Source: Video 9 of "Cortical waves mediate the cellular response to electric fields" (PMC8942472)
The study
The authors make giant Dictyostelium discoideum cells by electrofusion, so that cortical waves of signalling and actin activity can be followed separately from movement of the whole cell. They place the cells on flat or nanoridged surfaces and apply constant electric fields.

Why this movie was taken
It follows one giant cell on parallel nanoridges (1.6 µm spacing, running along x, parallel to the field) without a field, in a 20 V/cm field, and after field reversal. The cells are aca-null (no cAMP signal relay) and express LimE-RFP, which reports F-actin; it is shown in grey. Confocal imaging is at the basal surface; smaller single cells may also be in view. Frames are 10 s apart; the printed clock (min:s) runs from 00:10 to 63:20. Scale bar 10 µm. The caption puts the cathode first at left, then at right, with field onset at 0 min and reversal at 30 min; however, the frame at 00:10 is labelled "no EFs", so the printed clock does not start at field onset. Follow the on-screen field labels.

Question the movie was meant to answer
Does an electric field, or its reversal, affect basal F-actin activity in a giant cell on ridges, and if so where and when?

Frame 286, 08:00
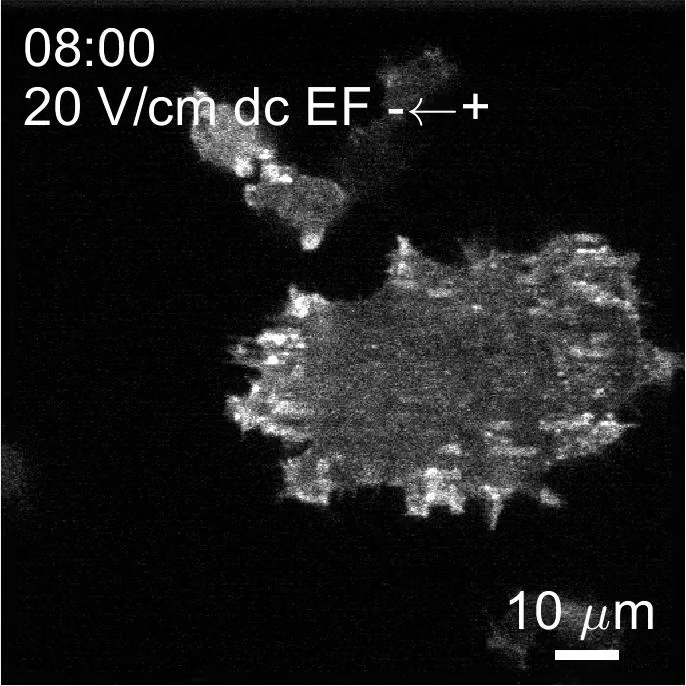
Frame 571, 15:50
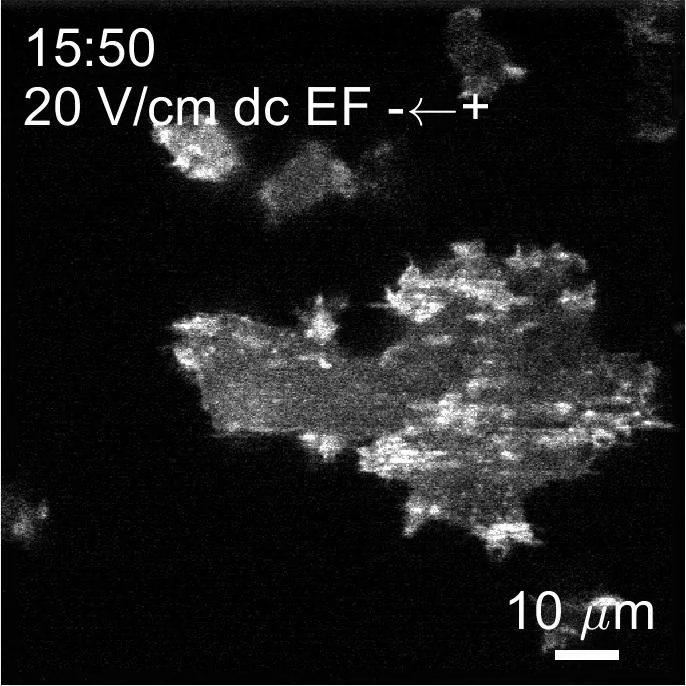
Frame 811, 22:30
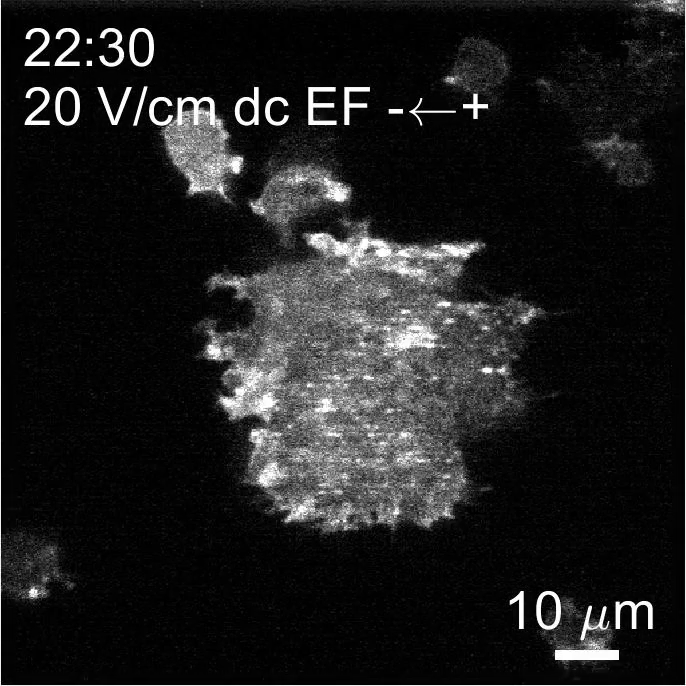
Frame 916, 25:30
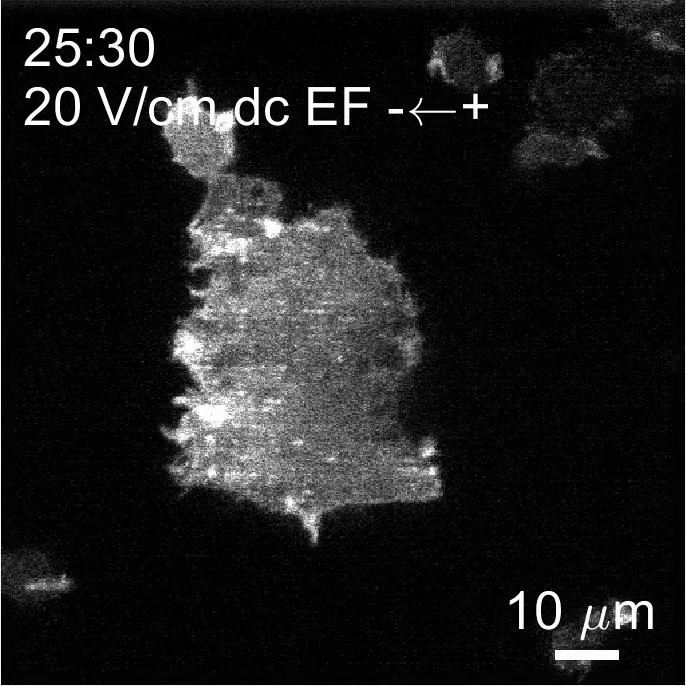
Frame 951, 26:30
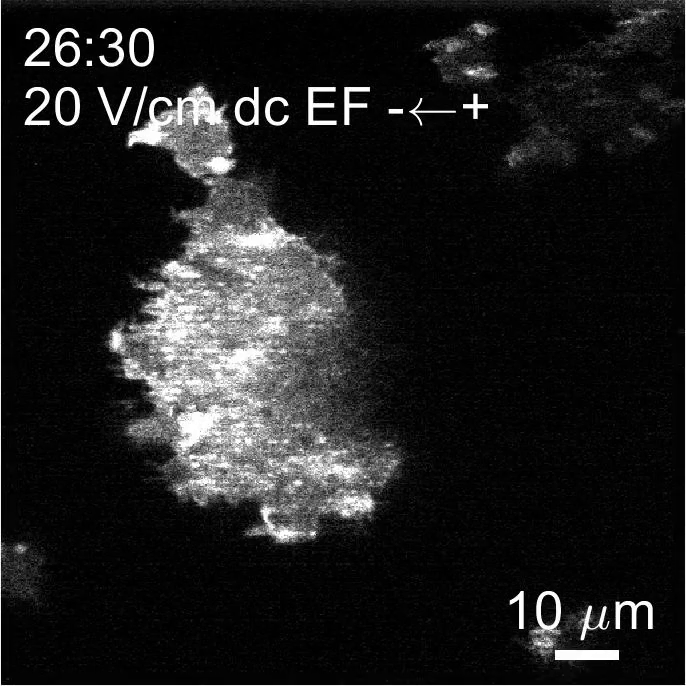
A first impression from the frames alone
Onset and reversal take similar times, so polarity memory may not be the main delay. Seen: after the field label appears at 05:00, the cathode edge first gains ground at 06:50-08:00, but the anode end releases only after 18:10, about 13 min later. After reversal at 30:00, the new cathode shoulder first gains clear ground by about 33:30, and the whole cell moves by about 42:20, about 12 min later. The starting states differ: only a weak, fluctuating left bias at onset, but strong opposite polarity at reversal. Inference: if memory of the old front set the delay, reversal should be clearly slower. Similar delays suggest a shared slow step, such as releasing adhesions, contracting or remodelling a very large body, on top of a faster local bias of 2-3 min. This is an alternative to the memory reading in the notes.

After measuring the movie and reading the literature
Field onset and reversal delays: matched only loosely
A giant amoeba takes roughly ten minutes or more to start moving after an electric field is switched on and again after it is flipped, but the apparent match in this movie compares different ends of the cell, part of which is out of view, so it cannot show whether mechanics or memory of the old front sets the delay.

No movie here changes adhesion, contractility, size or prior exposure, so what sets the delay is untested.

A giant cell placed in a field first pushes out towards the cathode and only much later lets go at the other end. The first reader noticed that this takes about as long at onset as at reversal, and argued that a shared mechanical step, rather than memory of the old front, might set the delay.

The individual times in Video 9 are mostly right. After onset at 05:00 the left edge advances from 6.8 min and the right end releases abruptly at 18.8 min. After reversal at 30:00 the upper right shoulder gains ground by 33:30, and faster advance begins at 38.6 min.

The comparison is weaker. The 13 min at onset is release of the rear; the 12 min at reversal is advance of the front and upper body. The new rear is clipped from about 29:20 to 48:50, and a stretched tail reaches the border until 48-50 min. By tail release, reversal takes 19-20 min against 14; by upper-body retraction, 11-12 min. First front movement is similarly prompt, but less than half as quick after reversal.

Of two further independent cells, one agrees. The flat cell in Video 10 advances 2.8 min after onset but 8.6 min after reversal, as memory predicts. The ridge cell in Video 6 takes about 14 and 13 min, as the reader predicts. Video 12 is the same cell as Video 9.

Equal totals would not separate the ideas anyway: onset builds a polarity, while reversal dismantles one and builds another. The authors report biased waves forming over 5-10 min, and new-front waves turning in about 4 min against 7 for old-front waves. I favour slow rearrangement of cortical excitability at about 50%, by inference. My own data support it only weakly: bias flips about 9 min after reversal in 2 of 2 ridge cells, but in Video 9 the shoulder moves before the flip and bias later returns left while the cell moves right. The old rear stops retracting within about a minute in only 1 of 3 cells, so it cannot rule out a mechanical limit.

The similarity is in print for single Dictyostelium cells, which reverse within 8-10 min, similar to initial stimulation; electrical memory has been measured through F-actin. The source paper plots the onset stages, including late retraction. What remains is edge-by-edge timing in giant cells, inconsistent across three. Interest is low.

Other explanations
1. Shared mechanical step (adhesion, contraction, large body), about 25% as main limit. Untested. For: rear release in Video 9 is abrupt and 12 min after the front first advances; a tail stays stretched until 19-20 min after reversal. Against: the old rear stops retracting within about 1 min of reversal in Video 9, but this is 1 of 3 cells: in Video 10 it retracts until 38.6 min and in Video 6 it had almost stopped before reversal. Single cells, far smaller, also show similar 8-10 min onset and reversal times, which argues against size as the sole cause.
2. Old-front polarity memory dominates, about 20%. Exposure before reversal is not varied. For: Video 10 front, 2.8 against 8.6 min; Video 9 front speed after reversal 0.85 against 1.9 um/min; tail release 19-20 against 14 min; old-front waves persist longer. Against: Video 6 reversal no slower than onset. Equal totals do not exclude memory, since the two events may be limited by different steps.
3. Timing set by intrinsic whole-cell actin bursts, about 5%, not tested. Flat-cell bursts are seen near 13, 21, 31 and 41 min, and front jumps at 12:50 and 41:00 coincide.
4. Measurement: landmark choice and clipping certainly contribute to the numerical match. Focus or segmentation does not explain the large edge moves, which are visible by eye in both planes.

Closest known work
Nearest: PMC6679393 (opened, passages). Single Dictyostelium; reversal completes within 8-10 min, 'a time span similar to that required to attain maximum level upon initial EF stimulation'. Same: similar onset and reversal times. Differs: population directedness of single cells, not edges of one giant cell; no mechanical inference in the passages read. Left as new: only edge-by-edge timing in giant cells, which does not agree across the 3 cells measured.
PMC7500600 (opened, passages): electrical memory; F-actin shifts 4.3 min after reversal and takes 9.2 min to lose polarization after field removal. Differs: single cells, no onset comparison in the passage read.
PMC8942472 (source, opened): as above.
PMC12824319 (not opened, search result only): giant Dictyostelium by another method; no field mentioned in the opening.

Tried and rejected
Centroid speed and total area after reversal: rejected, the cell is clipped. LimE bias at onset: rejected, already left-biased. LimE bias as evidence that signalling leads movement: weakened, because it does not lead in Video 9 and fluctuates in constant field in Video 6. Fast arrest of the old rear as a general rule: rejected, 1 of 3 cells. Video 12 as a replicate: rejected, same cell and neighbours as Video 9. Video 8: overlapping cells, no reversal, viewed only. Some left-edge steps in Videos 10 and 6 come from merging with neighbours, so those times rest on plots plus viewed frames. Video 6 has the field label on from its first frame, so its onset time is less secure and has no no-field baseline. No-field giant-cell movies were not opened (limit of five reached).

